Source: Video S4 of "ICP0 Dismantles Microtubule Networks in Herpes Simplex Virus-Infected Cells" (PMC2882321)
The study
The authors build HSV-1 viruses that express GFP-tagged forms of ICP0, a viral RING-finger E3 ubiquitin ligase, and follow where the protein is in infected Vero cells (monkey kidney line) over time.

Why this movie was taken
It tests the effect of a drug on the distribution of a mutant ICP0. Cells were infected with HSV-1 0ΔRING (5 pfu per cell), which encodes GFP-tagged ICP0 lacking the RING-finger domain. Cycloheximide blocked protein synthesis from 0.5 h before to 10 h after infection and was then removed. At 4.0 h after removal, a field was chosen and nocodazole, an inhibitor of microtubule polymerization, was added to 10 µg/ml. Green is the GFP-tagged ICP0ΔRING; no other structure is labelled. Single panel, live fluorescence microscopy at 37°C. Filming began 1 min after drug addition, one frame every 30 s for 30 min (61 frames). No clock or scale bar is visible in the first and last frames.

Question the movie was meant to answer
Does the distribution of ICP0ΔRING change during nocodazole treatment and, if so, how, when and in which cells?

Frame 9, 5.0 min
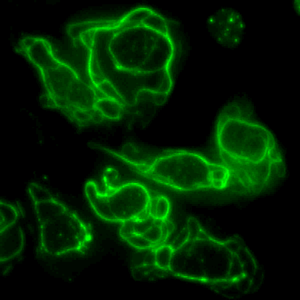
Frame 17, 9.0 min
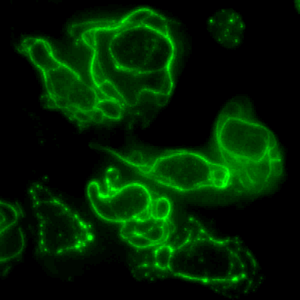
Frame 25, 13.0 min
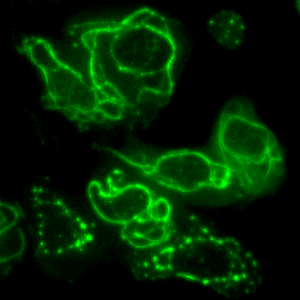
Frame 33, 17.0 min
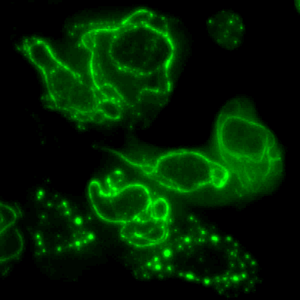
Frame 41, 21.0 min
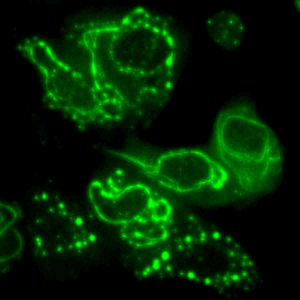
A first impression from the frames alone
ICP0ΔRING strands break like a fluid thread: thin strands early into fine close dots, thick strands late into large spaced bodies. The frames show thin strands turning into rows of small, closely spaced dots along their old path (triangular cell from about 3 to 4 min, lower-right cell by 9 min, outer strand of the large upper cell around 13 to 17 min). Thick strands swell and neck first, then give larger, more widely spaced bodies (outer side of the upper cell's nucleus from 19 min, its central strand from 21 to 25 min). From established knowledge, a liquid coat or thread breaks by surface tension with a delay and spacing that grow with its thickness, and condensates of other proteins bead on microtubules this way. My inference is that loss of a microtubule core leaves a cohesive ICP0ΔRING thread to break by itself. The notes mention beads, cohesion and stability of thick bundles, but not this size-spacing-time relation, which would also explain late failure of thick strands without extra microtubule stability.

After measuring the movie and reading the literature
Viral protein threads bead and round like fluid
When a microtubule-dissolving drug is added, threads of a herpesvirus protein break into rows of beads in 5 of 8 cells of one movie; thicker threads give wider-spaced beads, many fragments round up, and the time of breaking depends more on the cell than on thread thickness.

What cannot be shown comes first. Tubulin is not imaged, protein mobility is not measured, and there is one nocodazole movie. Loss of a microtubule core and surface tension are therefore inference. The timing test came out against the reader's idea.

What is seen: ICP0ΔRING strands, which mark microtubule bundles in the paper's tubulin stain, become rows of beads along their old paths in 5 of 8 traced cells. Round spots triple in number, while the untreated movie stays flat. Strands of RING-intact ICP0 bead without drug in one other movie, but fade.

Size and spacing. In 25 strands of the 5 beading cells, early bead spacing rises with strand intensity (rho 0.75; within-cell r 0.63, p 0.001-0.002), with slope near that expected if spacing follows thread radius. It survives removal of doubtful strands and of any one cell, although only marginally without the large upper cell (p 0.050). Limits: no single cell is significant alone, strands carry 1-7 beads, the relation fades within about 5 min of breakup, and it weakens at strict peak thresholds. Counting is not biased by brightness in simulation.

Time. The authors already state that dispersal time rises with thickness. Pooled data agree loosely, but cell identity explains 71-87% of onset variance and thickness 7-45%; within cells the trend is significant in 2 of 15 settings and negative in 5. Three strands of equal intensity, in two cells, break at 6, 14.5 and 19-23 min, and strands as thin in other cells survive. Thickness alone cannot explain late failure.

Fluid-like behaviour. Of 21 tracked elongated fragments, 8 round up and 9 stay elongated; none of 19 round ones elongates. One rod becomes a sphere in six minutes with its signal kept. Of two contacts followed, one fuses in about seven minutes and one does not. This fits a viscous material, but also a gel or clumping remnants.

I put fluid-like beading after loss of support at about 50%. Pre-existing bright spots guide beads in some strands.

Nearest known: TPX2 coats bead on microtubules in vitro and were linked to the same instability; a plant-virus bundling protein collapses with tubulin in nocodazole. The paper's Figs 5, 6, 7 and S1 were viewed; none plots spacing. What remains new is modest: early spacing follows thread thickness while timing follows the cell, in one movie. Labelled tubulin, unsaturated images and photobleaching recovery would decide it.

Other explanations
1. Piecewise depolymerization, remnants clumping (0.2). For: final bodies are alpha-tubulin positive per the paper (not shown); remnant size would rise with bundle size. Against: rod retraction, rounding of 8 of 21 fragments, one fusion.
2. Gel or elastic contraction (0.2). For: 9 of 21 fragments stay elongated, 1 of 2 contacts does not fuse, relaxation takes minutes. Against: one clear coalescence into a sphere.
3. Growth on pre-existing bright spots (0.1 as main cause). Early and post-break profiles correlate from -0.67 to 0.91: high in L3, UL2, L2; low or negative in L1, U1, U8, M1. Contributes in some strands; it is not fully excluded.
4. Extra stability of thick bundles as part of timing: not excluded; but 3 of 8 cells, including thin strands, stay unbroken, so cell-level stability, drug access or load must matter.
5. Bleaching or brightness-dependent counting: rejected.

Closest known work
Nearest opened: PMC6959270 (passages): TPX2 coats microtubules evenly, then beads into fusing condensates, 'potentially' Rayleigh instability. Same: coat beads and fuses. Differs: in vitro, cellular protein, microtubule kept.
PMC2882321 (opened): same movie; thickness-delay and globular bodies already stated.
PMC5707541 (opened, passages): begomovirus movement protein bundles microtubules and collapses with tubulin into aggregates in nocodazole; no dynamics or spacing.
PMC13308056 (opened, passages; preprint): condensates bundle microtubules by capillary forces in vitro; no breakup on core loss in passages read.
Abstract only: PMC4490368 (film on fibre, wavelength versus growth rate), PMC10367440 (MAP65/PRC1 condensates gel), PMC8123221 (HSV-1 ICP4 liquid-like).
Left as new: measured early spacing-thickness relation, and its separation from cell-set timing, for ICP0ΔRING in one movie. Nine searches found none on ICP0.

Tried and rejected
FWHM as thickness: does not discriminate. Thickness as main clock: significant within cells in 2 of 15 settings, negative in 5. Late spacing: no relation. Gap-based break time: fired in unbeaded C3-C5. Mass conservation: line integrals fell by about 30-55% in T1, U1, U3, U4 and U8 as beads left the traced path, so only L1 supports it. C1 contrast rise is tip retraction and a gradient. Video S2 spacing: strands too dim and fading, not measured. First Hessian run failed, redone.

